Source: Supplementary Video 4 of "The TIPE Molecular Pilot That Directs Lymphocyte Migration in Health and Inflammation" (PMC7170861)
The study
The authors compare leukocytes from wild-type mice and mice lacking the lipid-binding proteins TNFAIP8, TIPE2 or both, testing what these proteins do in cell migration in culture and in the animal.

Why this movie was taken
It is the mutant half of a pair with a wild-type neutrophil movie. Blood neutrophils from Tnfaip8−/− Tipe2−/− double-knockout C57BL/6 mice (preparation over 70% neutrophils) were loaded into a collagen IV-coated Ibidi µ-slide, rested 30–45 min at 37 °C, and given the chemokine CXCL1 (200 ng/ml in one reservoir). CXCL1 was applied to the top of the chamber. Single panel, 10× spinning-disk microscope. Cells appear as bright spots on black; the paper does not state the label. Stated interval 45 s; printed clock runs 00:00:00 to 01:21:04 (apparently h:min:s). Scale bar 50 µm.

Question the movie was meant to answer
How do neutrophils lacking both proteins move when CXCL1 is supplied from one side, in direction and in speed?

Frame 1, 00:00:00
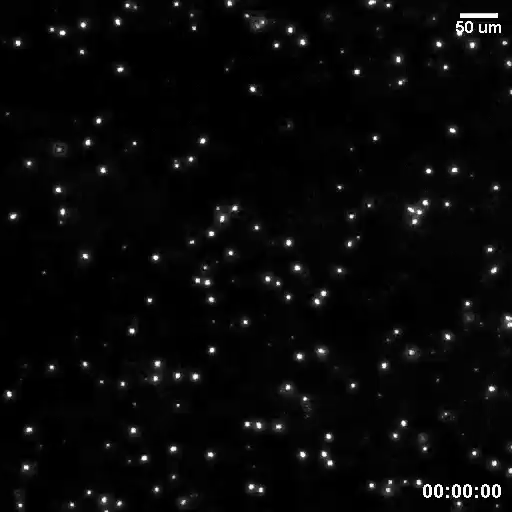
These are probably blood neutrophils from mice lacking both TNFAIP8 and TIPE2 (the genotype is inferred from file order), settled on collagen IV as CXCL1 is supplied from the top of the chamber. In normal mouse neutrophils, CXCL1 binds CXCR2, which signals through Gi proteins. A small difference in receptor occupancy across the cell becomes polarity: PI3K products and Rac drive actin assembly at the front, while RhoA and myosin contract the rear. TIPE proteins bind phosphoinositides, and in other work TIPE2 helps shape these lipid signals and restrains Rac. Losing both proteins could therefore impair steering, motility or both. The movie can separate these: cells that wander fast but aimlessly have lost direction, while cells that stay put have lost movement or adhered too firmly.

At time zero the population shows no collective bias. More than a hundred cells lie scattered across the chamber, mostly singly, with a few pairs and small clusters and no accumulation on the chemokine side. Most signals are compact and round, roughly a cell body or nucleus across, so at this magnification, and with the label unstated, lamellipodia and polarity cannot be judged. Dimmer specks may be out-of-focus cells, platelets or fragments. One frame cannot reveal who is already crawling.

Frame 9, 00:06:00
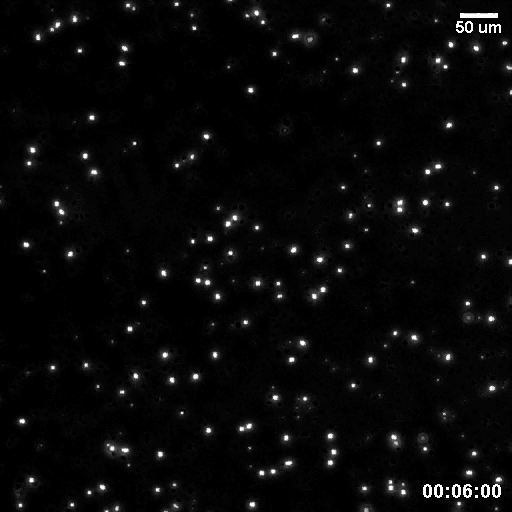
Over these six minutes many of the double-knockout cells crawl, but without a shared heading toward CXCL1. One cell near the lower middle travels about 30 µm toward the chemokine side. Another at the left edge covers about 40 µm mostly away from it, and one near the chemokine side also retreats about 35 µm. Two lower-central neighbours pass each other and separate, one moving mainly sideways. These displacements average roughly 5–7 µm/min, so the actomyosin machinery works in these cells. Other cells, including a close central pair, barely move. Flow or stage drift therefore cannot explain the dispersal.

The tight group on the right loosens as its members move apart, so contact is not permanently trapping them. Loss of the TIPE proteins may leave polarity able to form but poorly aligned with CXCL1, perhaps because phosphoinositide signalling is less confined to one side. However, the gradient may still be developing, and a wild-type comparison is needed.

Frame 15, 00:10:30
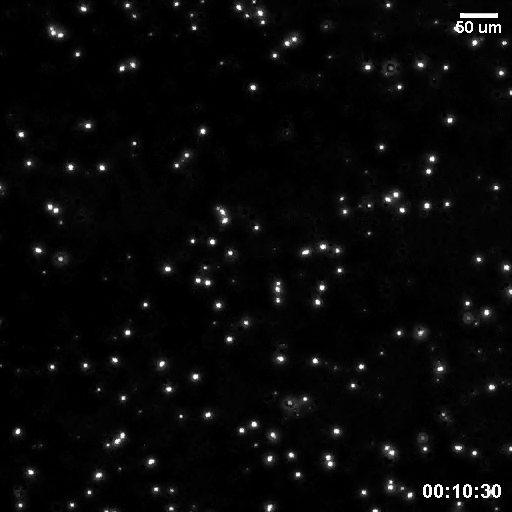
The double-knockout neutrophils keep crawling but still do not share a heading. In the lower centre, one cell climbs about 29 µm toward the CXCL1 side while a neighbour covers a similar distance away from it, both at roughly 6 µm/min. A third, farther left, travels about 34 µm obliquely toward the chemokine side. Each holds its course over several successive frames, so these cells can maintain a front and rear for minutes. What seems variable is where that axis points, perhaps because the gradient is weakly read, though it may also still be forming.

Motility also differs between cells: a central pair stays almost fixed throughout, probably through firm adhesion or lack of activation. Another cell crawls about 27 µm sideways and stops between two nearly stationary cells. That could be a chance encounter or local attraction; neutrophils elsewhere can recruit neighbours with LTB4, but one event cannot show this. No accumulation toward CXCL1 is evident yet.

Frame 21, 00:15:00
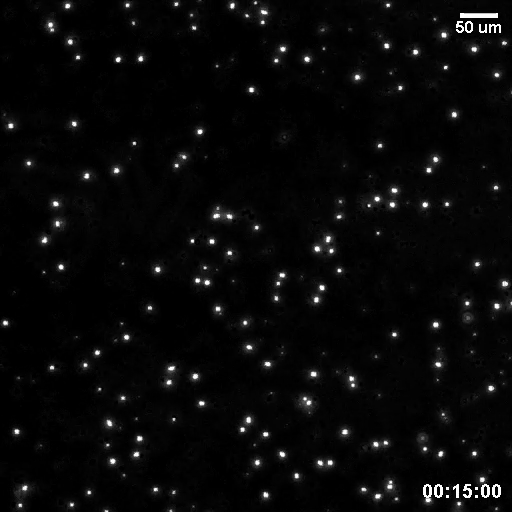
The double-knockout neutrophils stay motile without acquiring a shared heading, so the extra minutes have not yet revealed an effective CXCL1 bias. A lower-left cluster comes apart: one bright cell moves about 23 µm obliquely toward the chemokine, another goes about 30 µm sideways the other way, and a dim member stays put. Near the chemokine side, one cell leaves its partner and crawls about 30 µm away from the source. Cells this close should sense nearly the same CXCL1, so their divergence suggests that each one's internal front-rear axis is outweighing the external cue, perhaps through poorly confined phosphoinositide or Rac signalling.

Contact neither immobilises nor reliably repels them. One central cell rounds a stationary neighbour and continues toward CXCL1, while three cells nearby draw together into a tight triangle. LTB4 attraction could do that, but so could chance, given clusters dispersing elsewhere. The static central pair still has not moved.

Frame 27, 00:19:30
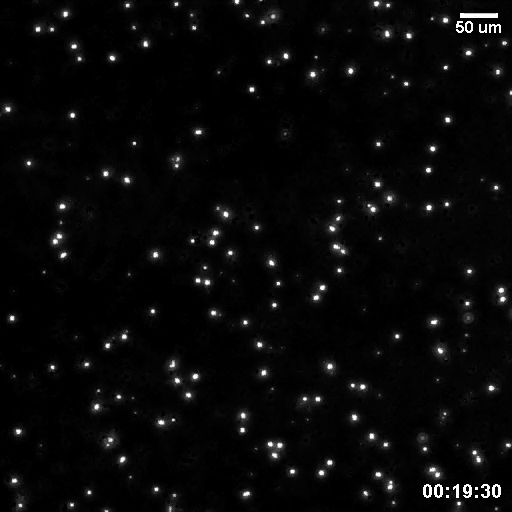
The double-knockout neutrophils remain motile, and a weak CXCL1 response is now conceivable, since several longer runs point toward the chemokine side. One lower-left cell advances about 29 µm. Several cells near the source also advance about 20 µm. Others, however, retreat by similar distances in the same region, so steering still looks loose, and only track counts against wild type could establish a bias.

Cells also gather locally. In the lower centre, three separated cells close into a tight triangle: one crawls about 25 µm sideways, one about 13 µm toward CXCL1 and one about 14 µm away from it. Converging from opposed sides cannot be a response to one shared gradient, so a local signal such as LTB4, or chance, could explain it. A bystander nearby travels about 35 µm (roughly 8 µm/min) to a stationary dim object, perhaps a cell. Such gatherings need not last: the earlier triangle has loosened as one member left toward CXCL1. The static central pair remains fixed.

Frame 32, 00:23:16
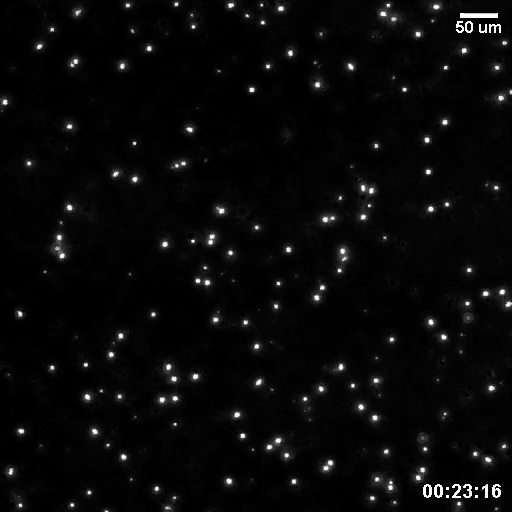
The double-knockout neutrophils do not build on the hint of a CXCL1 bias. Of about 60 cells that shift by more than 8 µm in this interval, half end nearer the source and half farther from it, so the long advances below are matched by retreats elsewhere. In the lower half, one cell left of centre crawls about 29 µm toward the source, another about 24 µm, and a central cell holds an oblique course for about 28 µm at roughly 7 µm/min. Their steady paths suggest that Rac-driven fronts and contractile rears stay stable for minutes in these mutants. Nearer the source, where CXCL1 should be higher, some cells advance about 20 µm while others retreat 15–23 µm. Receptor saturation or a shallow gradient could explain that as well as faulty phosphoinositide steering.

Local gatherings remain transient. The lower-central triangle opens as one member leaves sideways, while near the source two cells approach a third from opposite sides. LTB4 or chance remains possible, but contact does not hold cells together. The static central pair is still fixed.

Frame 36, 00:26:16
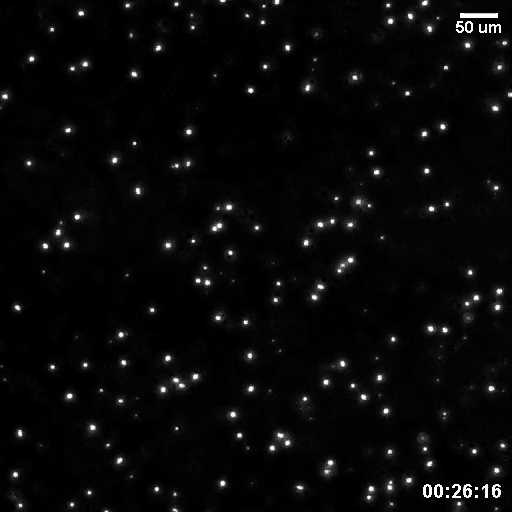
The double-knockout neutrophils remain motile without a shared heading toward CXCL1; many cells move sideways or away from the source, and advances and retreats nearly cancel. Most telling is a touching pair right of centre that comes apart: one member crawls about 25 µm toward CXCL1 while the other retreats about 18 µm. These neighbours started under nearly the same CXCL1 concentration, so they probably differ in their internal front-rear axis rather than in the cue. A central cell runs about 25 µm mostly sideways at roughly 8 µm/min without a turn, so its propulsion and short-term persistence look intact. Several cells nearer the source move 15–18 µm away from it.

Cells still join and leave groups. At lower left, two cells climb 13–19 µm to line up with two nearly stationary neighbours, while a third moves off toward CXCL1. LTB4, CXCL1 or chance could each contribute. The static central pair has not moved, suggesting persistent adhesion or inactivity.

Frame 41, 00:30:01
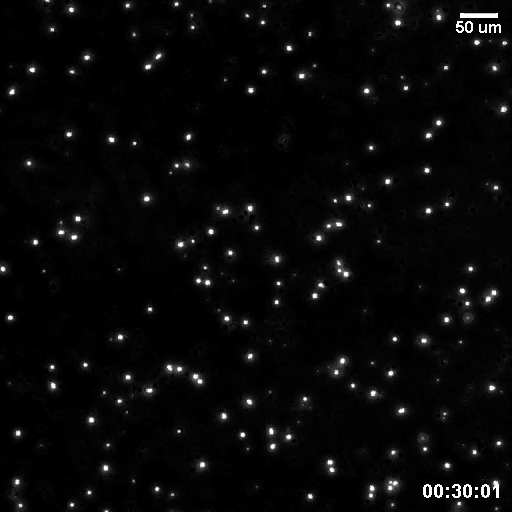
The double-knockout neutrophils stay motile but still show no shared heading toward CXCL1, and neighbours again choose opposite directions. On the right, a close pair splits, one member going about 14 µm toward the source and the other about 18 µm away. In the centre, one member of a touching pair climbs about 20 µm while its partner hardly moves, and a nearby cell crawls about 28 µm sideways at 7–8 µm/min.

Movement can also be intermittent. One right-central cell sits still for about 90 s, then covers over 40 µm, sideways and away from CXCL1, in two bursts separated by a slow step. Abrupt release of rear adhesion could do this, or a loosely attached cell could slip passively. Its neighbours show no matching jump.

The lower-left group re-sorts into two pairs: two cells converge from opposite sides, and another, briefly defocused as if lifted from the collagen, moves beside a stationary neighbour. LTB4 or chance fits. The static central pair remains fixed.

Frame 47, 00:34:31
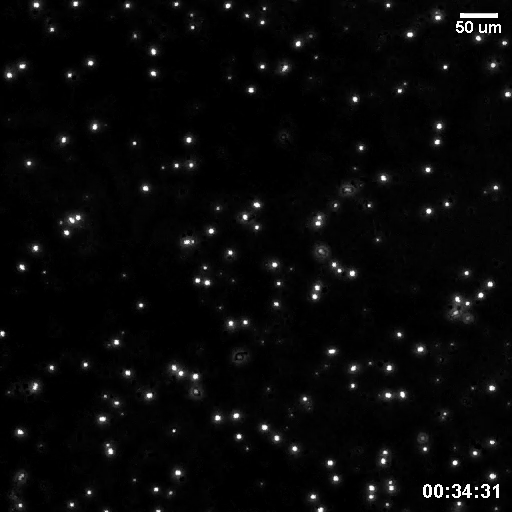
The double-knockout neutrophils still crawl at a sustained pace without a common heading toward CXCL1. One near the left side travels about 27 µm obliquely toward the source, and another lower down about 33 µm, mostly sideways and slightly away (6–7 µm/min). A close pair right of centre splits, its members leaving in opposite sideways directions with only slight progress toward CXCL1. Just below, two cells converge, one moving sideways and the other toward the source.

Contact can also accompany coordinated travel: in the centre, two touching cells drift sideways together by about 20–28 µm, turning around each other, while a third retreats beside them. Adhesion between them or a shared local signal such as LTB4 could explain this.

In the last 45 s, several scattered cells blur into rings while neighbours stay sharp, so whole-field focus loss is unlikely. Some may have lifted partly from the collagen. The static central pair remains fixed.

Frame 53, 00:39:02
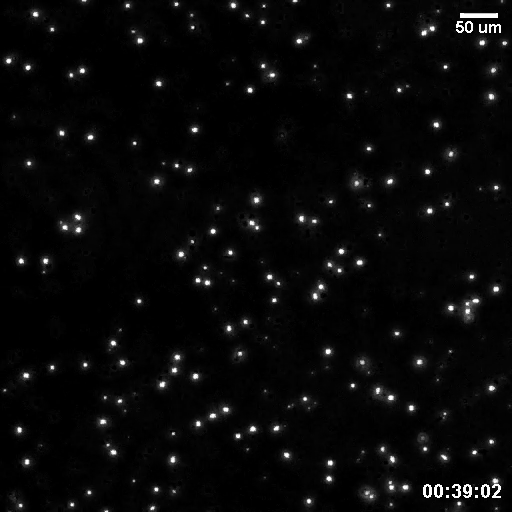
The double-knockout neutrophils that blurred out last time mostly return to focus and several crawl on, so any lifting off the collagen was brief, a rounded or loosely attached phase rather than loss of function. One at lower left sharpens and runs about 42 µm away from CXCL1 (roughly 9 µm/min), among the faster sustained runs so far; another, right of centre, goes about 25 µm sideways. A third, lower centre, sharpens but hardly moves, and one at lower right stays a fixed ring.

Steering is still inconsistent. Near the source, two stacked neighbours separate, one going about 23 µm obliquely toward CXCL1 and the other about 15 µm away. At lower right, a cell travels about 33 µm away from the source to join a pair. Such runs suggest intact propulsion with poor alignment of the front-rear axis, though a weak gradient remains possible.

A lower-left pair draws together, then reopens, so contact is again transient. The static central pair remains fixed.

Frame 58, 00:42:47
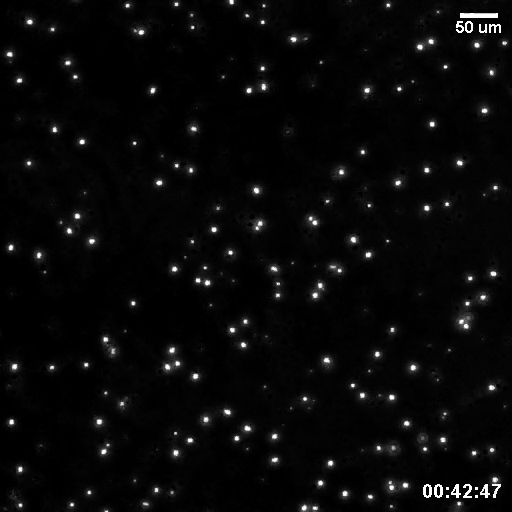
The double-knockout neutrophils keep crawling and still split their headings around CXCL1. Their longer runs are no faster than before, about 4–6 µm/min, while the typical mobile cell covers about 4.4 µm/min along its winding path. Right of centre, two neighbours advance together obliquely toward the source by about 21 and 15 µm, and one at lower right climbs about 22 µm. Yet another at lower right retreats about 21 µm, as do several near the source (about 20 µm). Propulsion therefore persists while steering stays loose, through faulty phosphoinositide polarity or a weak gradient.

Defocused cells again recover: one at lower right blurs, sharpens and then crawls obliquely about 20 µm, consistent with brief loosening from collagen. The persistent ring nearby never moves, so it is more likely a tethered or inactive cell than a freely floating one.

Groups keep re-sorting. At lower left, one cell climbs about 23 µm to make a tight triangle with two slower neighbours, while farther up a member leaves another triangle, away from CXCL1. LTB4 or chance fits. The static central pair remains fixed.

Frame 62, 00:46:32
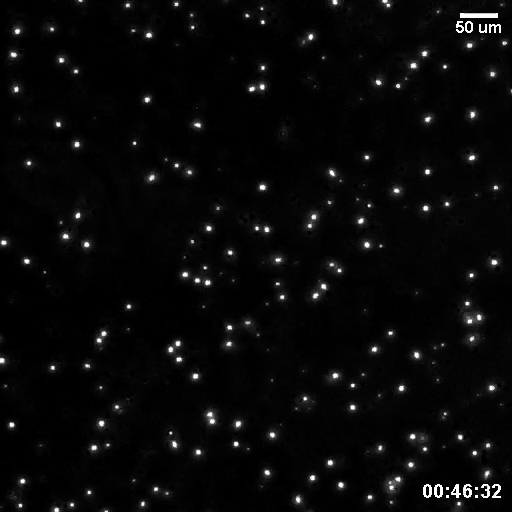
The double-knockout neutrophils still propel themselves well but are no better aligned with CXCL1, after more than half the recording. Near the source, two neighbours retreat together by about 26 and 18 µm, while another nearby advances obliquely by about 18 µm. Right of centre, one cell runs steadily toward the source for about 26 µm (7 µm/min), and at lower right two cells a short distance apart split, one advancing and one retreating by about 17–20 µm. Sustained runs in opposing directions again suggest working Rac and myosin machinery with a poorly oriented axis, though a weak gradient would look similar.

At the right, a cell crawls about 26 µm away from CXCL1 to settle beside an immobile, ring-like object, and lower down another goes about 19 µm to a second ring. If these are damaged cells, they might release attractants such as LTB4, but two arrivals could be chance. The static central pair still does not move, although a third cell has crawled about 16 µm toward it.

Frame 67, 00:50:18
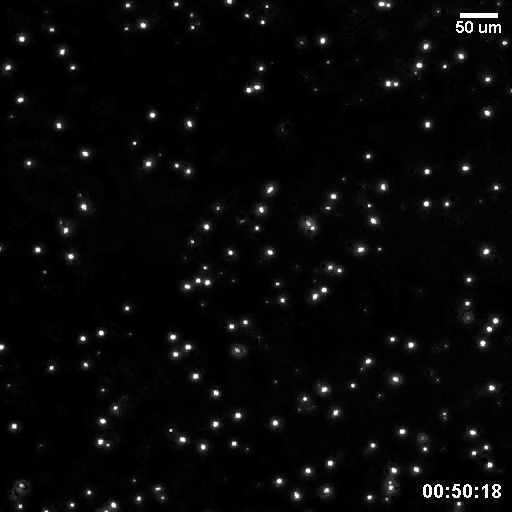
The double-knockout neutrophils remain motile but poorly aligned, and their visits to the ring-like objects now look temporary. Three cells around the immobile ring at the right leave it together, travelling mostly sideways by about 15–28 µm, while the ring and one neighbour stay put. At a second ring lower down, the adjacent cell also departs, by about 16 µm. This weakens my suggestion that these objects release a lasting attractant such as LTB4, unless the signal was brief. The shared heading could reflect a local cue or mutual adhesion, since other nearby cells go elsewhere.

CXCL1 steering still differs between neighbours. In the lower part of the field, one member of a pair crawls steadily about 29 µm toward the source (7–8 µm/min) while its partner barely moves. Farther right, one cell advances about 15 µm and another retreats about 17 µm. A nearby cell blurs into a ring, then sharpens within 45 s, consistent with brief loosening from collagen. The static central pair remains fixed.

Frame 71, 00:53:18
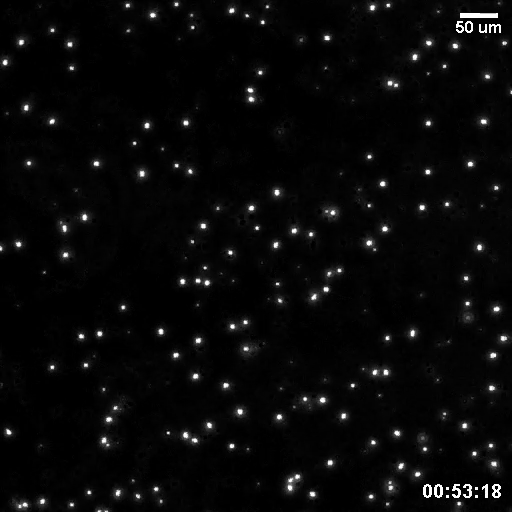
The double-knockout neutrophils keep crawling, still divided around CXCL1; the typical mobile cell covers about 4.6 µm/min along its path, and only the straighter runs displace cells by 5–8 µm/min. Near the source, several cells advance 13–18 µm while others retreat 12–16 µm; at the left, one runs about 26 µm sideways.

The three cells that had left the right-hand ring together now part: one goes about 16 µm toward CXCL1, and the others about 20 µm sideways and away. Their shared heading was therefore brief, which argues against lasting adhesion.

Local gathering is clearest at the bottom centre, where three cells converge from different sides by 14–16 µm and stay in a tight triangle for at least 90 s. Right of centre, two more close up from about 40 µm apart to near contact. LTB4 could draw such neighbours, but a left-central trio opens meanwhile, so chance remains possible.

Defocused cells again recover: a central pair sharpens and then separates, and one at lower left sharpens while crawling about 25 µm away from the source. The static central pair remains fixed.

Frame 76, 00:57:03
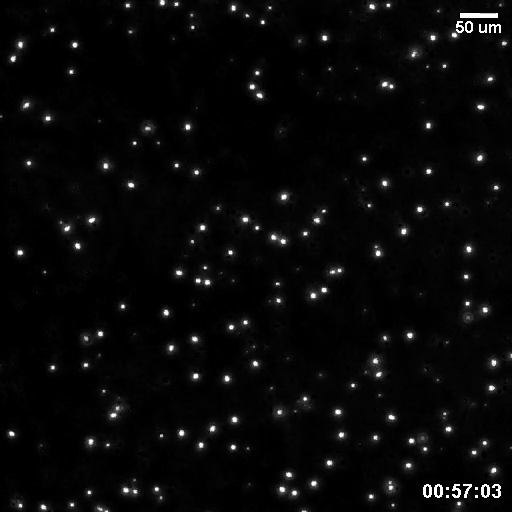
The double-knockout neutrophils keep strong propulsion but still point different ways around CXCL1. At lower right, one climbs about 35 µm toward the source (9 µm/min), among the fastest sustained runs so far, while two between there and the centre retreat about 25 µm. One right of centre runs about 26 µm sideways. Such steady, divergent runs fit intact front-rear machinery with loose alignment, though a weak gradient is not excluded.

The fast climber stops beside the second ring-like object, so this run could equally be a response to a local cue or chance.

The bottom-centre triangle opens to gaps of about 15–20 µm, so that gathering was transient too. In a right-of-centre pair, one member moves about 21 µm around its slower partner toward CXCL1, suggesting loose contact that lets cells slide past each other. In the lower centre, a blurred cell sharpens and crawls about 23 µm away from the source, leaving a faint stationary patch behind, perhaps debris or membrane remnants. The static central pair remains fixed.

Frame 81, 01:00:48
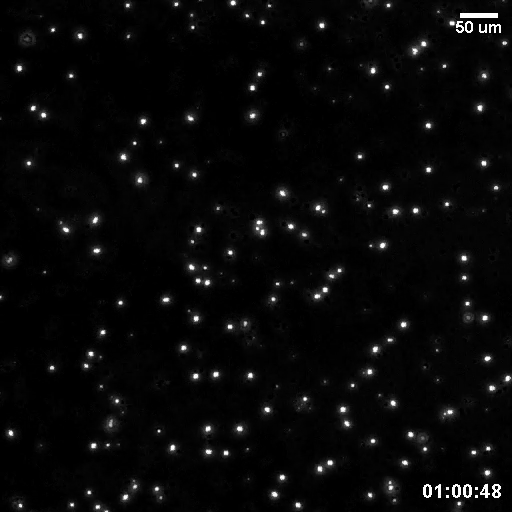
The double-knockout neutrophils still show no shared heading: several long runs point toward CXCL1, but across all moving cells only about 54% end nearer the source, and the average gain is within the scatter. Right of centre, one cell runs steadily toward the source for about 29 µm (8 µm/min), and one lower-central cell climbs about 27 µm. Others nearby advance 16–19 µm, and near the source one member of a touching pair leaves obliquely by about 24 µm while its partner barely moves. Yet another source-side cell quits its trio and retreats about 28 µm, and one at lower left retreats about 23 µm. Fronts thus form and drive long runs, but CXCL1 does not visibly decide where they point; uneven receptor signalling or poorly confined phosphoinositides could explain this.

In the centre, two cells converge from opposite sides on a dim, nearly stationary one, forming a tight trio. One of them came from a pair whose other member moved about 22 µm obliquely toward the source. LTB4 or chance remains possible. The fast climber lingers beside the second ring, and the static central pair stays fixed.

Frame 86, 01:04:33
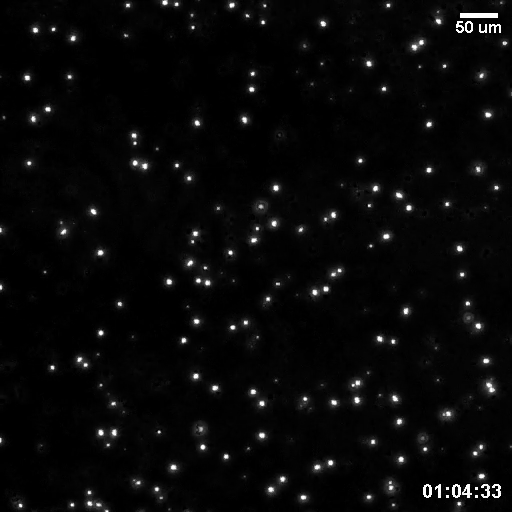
The double-knockout neutrophils keep their propulsion, but their runs still add up to no shared heading toward CXCL1. Right of centre, several advance 17–22 µm, and in the lower part one climbs obliquely about 33 µm (9 µm/min) as its neighbour leaves at a different angle. Yet a lower-central cell runs about 31 µm sideways, and one nearer the source, at left, retreats about 23 µm to a dim stationary object. Such persistent but divergent runs suggest that fronts and rears form and hold while CXCL1 orients them weakly or not at all, though a shallow gradient remains possible.

The central trio comes apart: one cell leaves toward CXCL1 by about 21 µm and another retreats about 15 µm, while the dim member stays. Elsewhere, two lower-central cells close from about 50 to 19 µm apart, so LTB4 or chance still fits. One of them blurs on the way and sharpens again, consistent with brief loosening from collagen. The cell beside the second ring, probably the earlier fast climber, departs toward the source, so that stop was temporary. The static central pair remains fixed.

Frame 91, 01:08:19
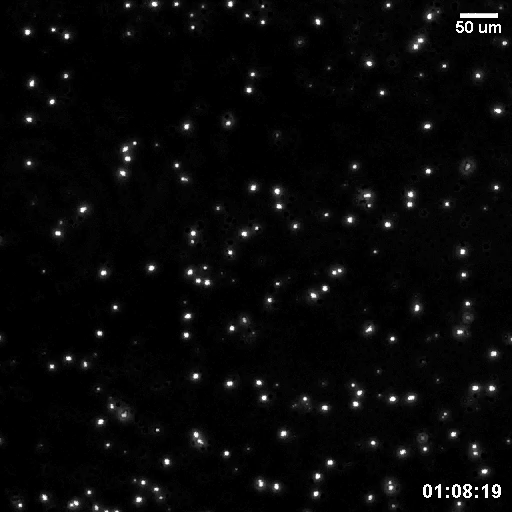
The double-knockout neutrophils still read CXCL1 inconsistently. About 62% of moving cells end this interval nearer the source, but the average gain is only about 2 µm, within the scatter. The typical mobile cell covers about 4.7 µm/min along its path; the conspicuous runs below are faster, 6–8 µm/min. Left of centre, one travels obliquely toward the source by about 29 µm, while another at similar distance from CXCL1 retreats about 28 µm. In the upper centre two advance 23–26 µm, one of them first sharpening from a blurred ring, so brief loosening from collagen again leaves motility intact. At lower right, a cell leaves a dim companion and retreats about 28 µm. Fronts and rears therefore appear to hold for minutes, with either weak steering or a shallow gradient setting their varied headings.

Contact again redirects or delays cells only briefly: at lower right, one climbs to touch a neighbour, then the two part sideways to about 25 µm within 90 s. Nearer the source at left, one retreats about 20 µm to line up with two neighbours moving mainly sideways; a local cue such as LTB4, or chance, fits better than CXCL1 alone. The static central pair remains fixed.

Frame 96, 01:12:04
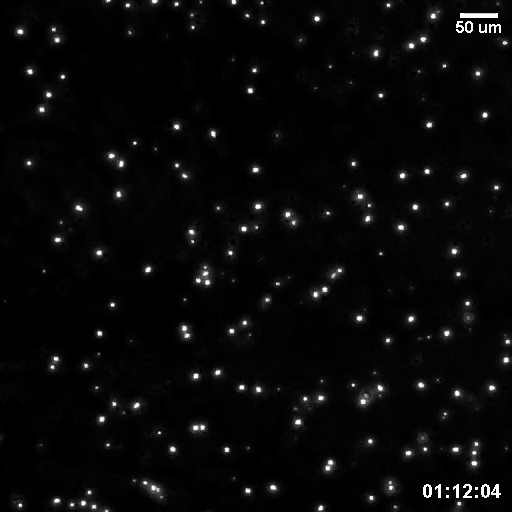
The double-knockout neutrophils still generate steady, opposed runs around CXCL1, so their propulsion holds while steering stays loose. Left of centre, one cell climbs about 27 µm toward the source, and nearer the source another travels about 26 µm obliquely away, blurring briefly on the way. In the upper centre, a close pair separates: one member squeezes past and runs about 32 µm obliquely away from CXCL1 (8–9 µm/min), the other about 15 µm away to join a slower cell, while a neighbour advances about 24 µm. Right of centre, one member of another pair climbs about 26 µm and its partner barely moves.

At lower right, two neighbours diverge sideways, each also gaining 14–16 µm toward the source. Their axes may be biased by CXCL1 without being set by it, or the gradient may be shallow.

Gathering continues: one central cell crawls about 20 µm sideways into a tight group whose other members stay fixed. LTB4 or chance could explain that, but the shared gradient alone would not predict it.

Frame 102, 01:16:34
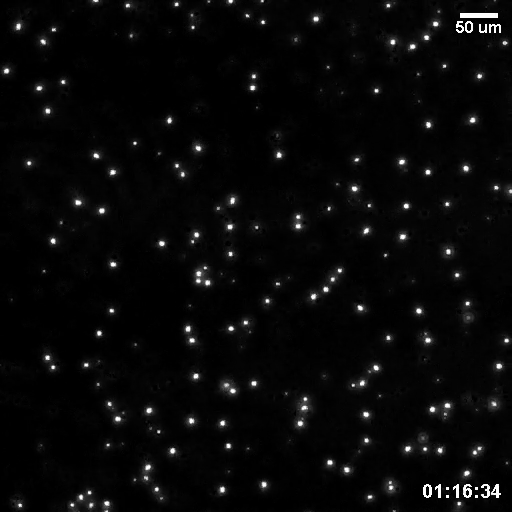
The double-knockout neutrophils still propel themselves well while splitting their headings around CXCL1. Left of centre, one climbs about 38 µm toward the source (8–9 µm/min), while a neighbour moves about 24 µm obliquely away. In the upper centre, another runs about 36 µm obliquely toward the source, and a cell to its left, starting nearer CXCL1, retreats about 27 µm. Such steady, opposed runs suggest that fronts and rears hold but are loosely aligned with the cue, though a shallow gradient remains possible.

A trio in the lower right breaks apart: one member advances about 26 µm and another retreats about 17 µm. The third sharpens from a blur and then moves toward the source, consistent with renewed contact with collagen. Two lower-central pairs also split, each sending one member about 25 µm sideways. Meanwhile, two cells between them and the centre converge from about 37 to 11 µm apart, so LTB4 or chance still fits. A central row of four cells barely shifts, suggesting firm adhesion or inactivity.

